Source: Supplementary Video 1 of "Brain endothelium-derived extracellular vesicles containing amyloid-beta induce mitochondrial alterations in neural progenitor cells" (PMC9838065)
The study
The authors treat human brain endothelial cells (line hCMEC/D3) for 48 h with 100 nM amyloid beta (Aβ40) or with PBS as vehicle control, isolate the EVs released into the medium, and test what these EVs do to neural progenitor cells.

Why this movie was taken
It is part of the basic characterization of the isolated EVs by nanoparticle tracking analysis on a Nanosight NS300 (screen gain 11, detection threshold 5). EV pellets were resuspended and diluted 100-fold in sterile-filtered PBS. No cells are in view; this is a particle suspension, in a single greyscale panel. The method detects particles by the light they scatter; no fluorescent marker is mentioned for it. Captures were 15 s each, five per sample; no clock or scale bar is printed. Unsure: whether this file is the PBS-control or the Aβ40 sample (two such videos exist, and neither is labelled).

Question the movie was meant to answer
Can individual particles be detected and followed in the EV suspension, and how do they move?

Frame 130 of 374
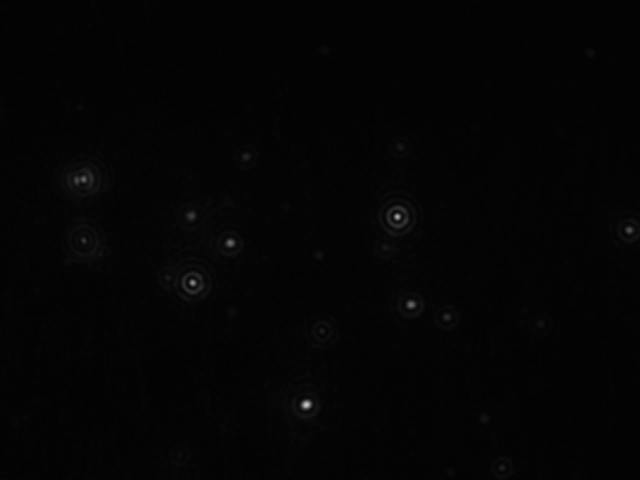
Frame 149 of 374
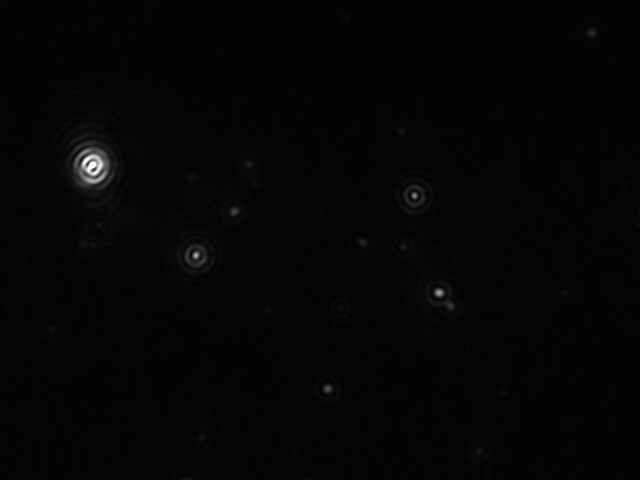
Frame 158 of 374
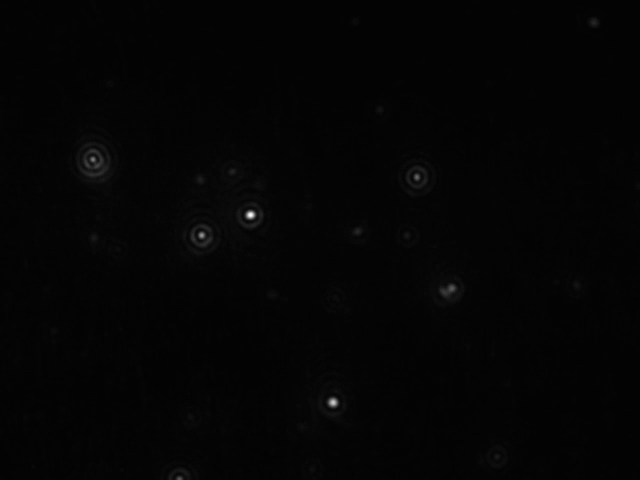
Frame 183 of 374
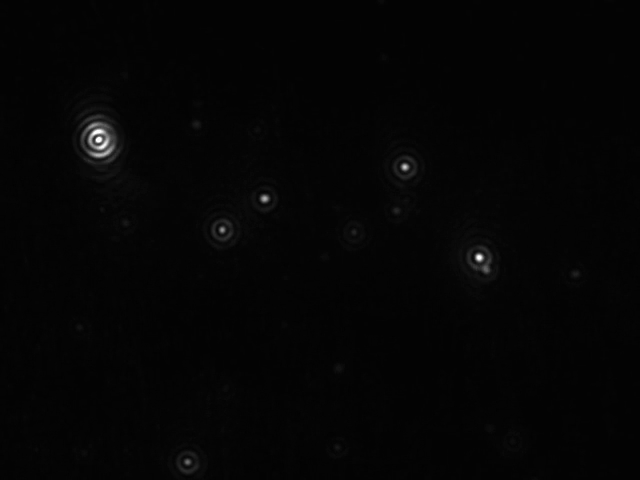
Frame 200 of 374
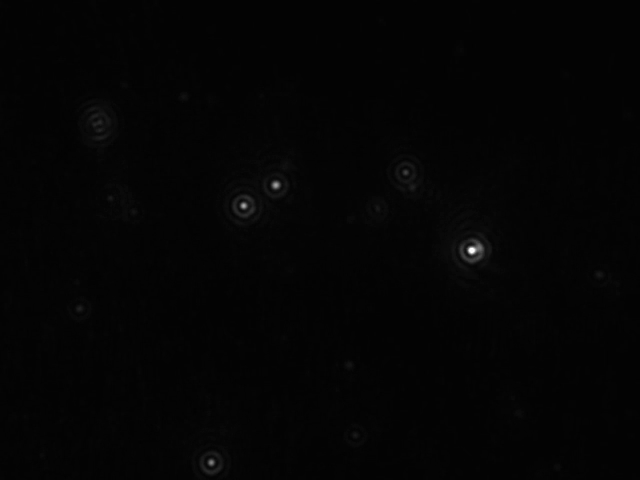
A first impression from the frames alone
Two particles stay nearly overlapping for about two seconds or more, longer than free diffusion readily allows. Seen: the fainter particle approaches the brighter one by about frame 142. In every sheet frame from 158 to 207 it lies within roughly the inner ring of its neighbour, while its bearing swings right round. The pair then opens slowly. Established: free neighbours separate with the sum of their diffusion coefficients, and in-plane separation grows whether or not their depths differ. Inference: by my rough reading, the brighter member alone wanders by more than this gap in the same time, so remaining so close looks improbable for two free particles. The notes judged passing particles likelier because the gap and bearing vary, but they did not test how long free particles would stay close. A loose, reversible contact or flexible tether (membrane-protein corona, nucleic acid strand, protein filament) would allow both the swinging bearing and the later release. Positions are read by eye from sheets and overlapping images may hide excursions.

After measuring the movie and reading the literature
Two vesicles linger together, probably by chance
Two light-scattering particles from a vesicle sample overlapped on screen for about two seconds; they were not stuck together, and free particles that happen to meet would stay together this long in roughly 4-20% of meetings, though a long soft tether cannot be excluded from one event.

The movie shows particles of an extracellular-vesicle preparation by scattered light. The first reader saw two of them stay nearly superimposed for about two seconds and suggested a loose contact or a tether. No bead, DNase or detergent control exists among the paper's two movies, and depth is not measured, so the cause cannot be tested directly.

What is seen: one pair, one event. Fitting both spots in each frame shows a gap of at most 18.1 px in all 53 frames from 152 to 204, about 2.1 s, mean 8.3 px. The pair had been about 18 px apart earlier, at frames 96-99, and by eye is about 55 px apart near frame 330.

Contact is not supported. Scaling median diffusion to the paper's mean size of about 182-186 nm gives roughly 0.16 um per pixel, an inference. The mean gap is then about 1.3 um, and 92% of frames 155-203 exceed 4 px. Simulated rigid dimers would show step correlation 0.27-0.57 and relative diffusion 1.0-3.9; the pair shows 0.17 and 5.1.

A soft tether is harder to judge. The same control shows that step correlation and diffusion rate cannot separate a soft spring from freedom. The flattened relative displacement is no evidence either: free pairs chosen because they stayed close look as confined in 9-37% of cases. Only the dwell carries information. Simulated free pairs that overlap linger this long in 20% to 3.5% of encounters for relative diffusion 4.7 to 8, and such a dwell is expected in 3.5-33% of movies with 12-19 particles. A spring with a few frames' relaxation would stay in 43-91% of runs.

Evidence against chance: from the observed entry gap, staying has a probability of only 0.3-1.5%; confined motion is preferred at P = 0.01 to 0.06 given overlap; and a stricter field criterion is met in only 0.3-10% of movies. The first and third use a window or threshold chosen after seeing this pair.

In the one other movie, one fitted pair stays within 20.4 px for 28 frames, ordinary for free overlap. It does not reproduce the long dwell.

The paper uses the videos only to show tracking; its EV results, Figure 1 and supplement passages contain no pair analysis. That passing objects can mimic interaction is published (PMC3759922).

Verdict: a real, somewhat long encounter, most likely chance (about 80%); a soft tether remains at about 10%.

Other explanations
1. Micrometre-long soft tether such as DNA or fibril, holding only in about 152-204 (about 10%). For: a simulated spring with 4-6 frame relaxation stays within 18.2 px in 43-91% of runs and gives mean gap 7.4-8.9 px and maximum 17-19 px, like the data. Against: needs about 3 um reach (inferred scale) and a release; no filament visible; 1 event only. A tether lasting over 110-290 would need about 36 px (about 5.7 um) reach. Not excluded by step correlation or diffusion rate.
2. Surface contact or short stiff bridge (about 2%). Against: gap above 4 px in 92% of frames 155-203; rigid-dimer control not matched.
3. Shared flow or hydrodynamic coupling aiding chance (about 5%). For: correlation 0.17, marginally positive; pair centre drifts +31,-46 px in 155-203. Against: uniform drift cancels in the gap.
4. Optical ghost or display artefact (about 1%). Against: two resolved spots with own rings and independent brightness.
5. Partner exchanged during the closest frames (about 2%). Identity cannot be followed below about 6 px.

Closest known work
Nearest: PMC3759922 (opened, passages). Same: independent moving objects that pass by chance can be read as interacting; uses trajectory correlation and simulated Brownian pairs. Differs: two colours, intracellular, not scatter NTA. Its correlation test would not settle a soft tether here.
PMC5824382 (opened, passages): hypothesis of exosome dimers, from TEM and NTA size peaks; contact dimers, not a micrometre-spaced pair followed in time.
PMC3760643 (opened, passages): EV NTA protocol; diffraction rings, and NTA cannot distinguish aggregates from large EVs.
PMC5364544 (opened, passages): chance misassignment of mobility transitions in short tracks.
PMC12824988 (opened, passages): EV-lipoprotein binding and transient aggregation as a concept; the passages read show no two-particle dwell.
What is left as new: only one worked example of a long chance encounter in an EV NTA video; no new biology shown.

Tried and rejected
Automatic pair census in both movies: rejected, because rings and saturated doublets of bright particles gave false pairs; no empirical encounter rate is claimed. OU versus Brownian with 25 unconditioned null runs: replaced by 20,000 runs conditioned on overlap, then by free pairs conditioned on staying. Step correlation and unchanged diffusion as evidence against any tether: withdrawn, since the power test shows they exclude only a rigid contact. Other-movie pair: relative D 11.6, step correlation 0.11, confinement LR 3.9; different ring patterns suggest different depths, but depth was not measured. Top-centre neighbour in the main movie: looked at, not fitted; stays separated.

